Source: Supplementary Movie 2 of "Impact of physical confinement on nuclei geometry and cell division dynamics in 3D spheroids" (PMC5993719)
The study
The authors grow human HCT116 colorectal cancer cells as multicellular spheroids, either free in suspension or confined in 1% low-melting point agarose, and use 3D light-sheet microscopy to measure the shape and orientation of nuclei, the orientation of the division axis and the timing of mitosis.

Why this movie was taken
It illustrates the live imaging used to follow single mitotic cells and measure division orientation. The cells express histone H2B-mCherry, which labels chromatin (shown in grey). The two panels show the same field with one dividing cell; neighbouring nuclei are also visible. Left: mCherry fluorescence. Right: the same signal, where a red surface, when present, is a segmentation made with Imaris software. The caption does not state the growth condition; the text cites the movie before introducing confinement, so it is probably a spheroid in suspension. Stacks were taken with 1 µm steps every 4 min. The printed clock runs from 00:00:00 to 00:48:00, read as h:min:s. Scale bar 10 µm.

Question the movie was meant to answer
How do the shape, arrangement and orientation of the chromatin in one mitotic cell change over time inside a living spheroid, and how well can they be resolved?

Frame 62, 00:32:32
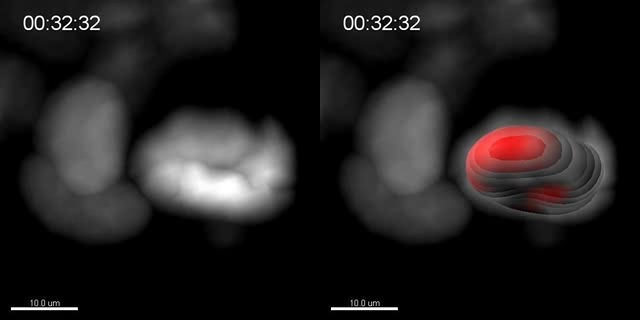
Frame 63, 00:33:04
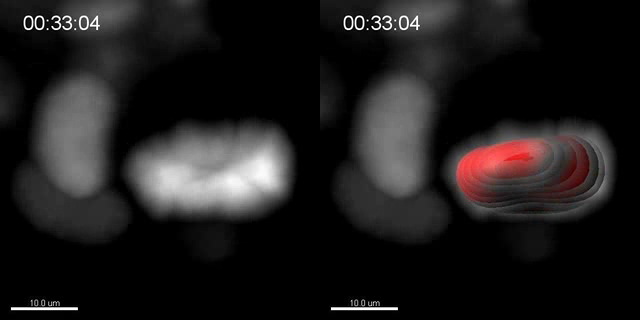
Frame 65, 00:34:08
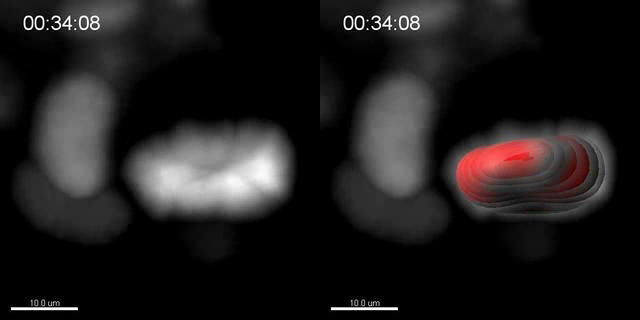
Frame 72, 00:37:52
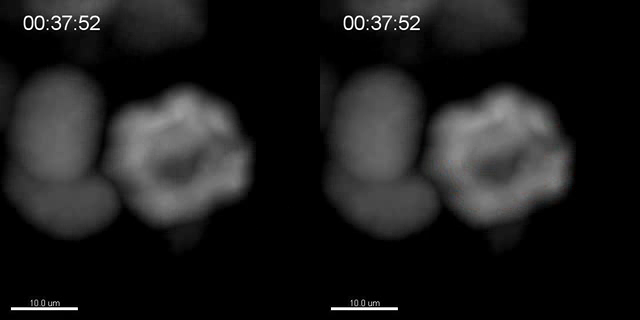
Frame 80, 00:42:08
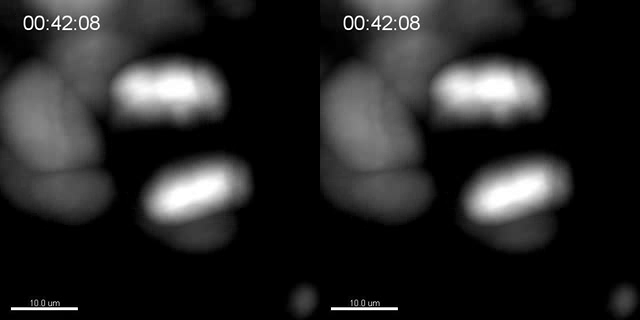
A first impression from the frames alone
Division axis seems to swing out of the view plane and back just before anaphase. Seen: the chromatin goes from a tilted ring (frames 47-62) to an edge-on-like bar (63-70), an open near-circular rosette (72-78), then two edge-on sets (80). The separation line lies close to the perpendicular of the earlier bar. If bar and rosette are one ring, its axis went from near the view plane to steeply toward the viewer and back within two sampling intervals. Inference: a large, reversible spindle rocking that ends near its earlier orientation, perhaps through cortical dynein pulling unevenly in a crowded cell. The neighbours also change outline, so view or tissue rotation may contribute. This bears directly on a study of division orientation, because an axis read from one pre-anaphase stack could be badly wrong.

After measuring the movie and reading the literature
Apparent axis swing may be early chromosome separation
In one dividing cancer cell in a spheroid, the chromosomes look like a bar, then an open flower, then two separating sets; this could be read as the division axis swinging away and back, but the single "flower" image is somewhat better explained as the two sets starting to part, and the movie cannot settle it.

What can be tested here is limited. The deciding tests, plane fits in raw stacks registered on neighbours or labelled poles, cannot be run on a rendered movie, and ring-model fits tied (0.038 one face-on ring, 0.039 two rings).

The described sequence is in the pixels. In one cell a tilted ring closes into a bar, becomes an open rosette, and then two sets separate nearly at right angles to the bar. The file has only twelve distinct images, so the swing rests on one stack.

I think that stack is more likely early anaphase, two sister sets overlapping obliquely (about 55%). The rosette's rim is weakest at two nearly opposite points, and the line through them lies 10-17 degrees from the line expected from the later separation. A clear two-body figure in movie 4 behaves alike, while two images of an open ring do not. This is one rosette, and such agreement could be chance about one time in five. The rosette is dim (108, against 153 before and about 165 after), and a broader, dimmer figure comes just before resolved sets in 3 of 3 other readable divisions, weakly in the third. The authors' plate surface is also absent from this stack; that they judged it anaphase is my inference.

Several results go the other way. The rosette looks closed, and its central gap is deep in the middle and shallower at both ends, as in a ring. A second early-anaphase control lacks the two weak points. A real-looking ring-to-bar change in movie 4 also changes width and dims the ring somewhat, so I withdraw width as evidence and count dimming as partial. That change also shows that a plate can appear to tip between adjacent stacks, one way, in 1 of 3 other divisions. The return swing appears in 0 of 3.

A real out-and-back swing therefore stays at about 25%. View or tissue rotation may contribute, because a neighbour changes width and brightness too. Nothing here tests dynein or crowding.

The passages and figures I examined give one orientation per cell and no axis over time. The general warning is published: pre-anaphase spindle angles are unreliable in fly wing discs, and rocking occurs in HeLa cells. What would be new is one unproved example in a spheroid. The finding ranks low.

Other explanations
1. Real out-and-back swing of the plate, about 0.25. For: closed outline; single face-on ring fits as well as any; a large one-way ring-to-bar change between adjacent stacks occurs in 1 of 3 other divisions (movie 4 upper cell), so plates can appear to tip fast here; rocking is known elsewhere. Against: rim weak points lie near the later sister plane; dimming exceeds that of the open ring; two large opposite turns in about 8 min; 0 of 3 other divisions show the return. Dynein pulling or crowding as cause: untested.
2. Camera or tissue rotation, about 0.15, or partly mixed in. For: upper-left neighbour half-maximum width 65 -> 77 -> 85 px, brightness dips and recovers. Against: neighbour layout is kept and the width does not reverse.
3. Stack out of order or acquisition fault, about 0.05. Frames 1, 6, 14 also show a dimmer stack that reverts; neighbour positions do not suggest reordering.

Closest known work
Nearest: PMC4958339 (opened, passages): in fly wing discs spindle angles vary widely before anaphase and do not reliably predict division orientation until then; n=22 live mitoses with centrosomes. Same warning about single pre-anaphase angles. Left as new: only a possible example in one spheroid cell, unproved.
PMC4619738 (opened, passages): HeLa rocking in about 20% of control cells; z rotations and large xy movements in about 53% of BAG3-depleted cells. Same kind of motion, 2D culture, labelled spindles.
PMC3274476 (opened, passages): same group's light-sheet imaging of HCT116 spheroid mitosis; no swing found in passages read; notes registration needs improvement.
PMC12193269 (opened, passages): long prometaphase axis predicts spindle orientation; not a late swing.

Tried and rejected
Ring models: ranking depends on model flexibility. In a check they chose correctly for movie 4 frame 78 (two, 0.024 vs 0.040) and frame 55 (one, 0.037 vs 0.042) but tied on the rosette. Width conservation, used in my first draft, is withdrawn after the a check control. Brightness of static renders in movies 6 and 7 (164 edge-on vs 173 face-on; 151 vs 154) shows no face-on dimming, but is set against by the dimmer open ring in movie 4 and by saturation. Gap profiles along the later axis: gap deepest in the centre (0.52) and shallower at both ends (0.94, 0.75), more ring-like than two-body; not decisive. Integrated signal not used as mass (unknown render mode, saturation).

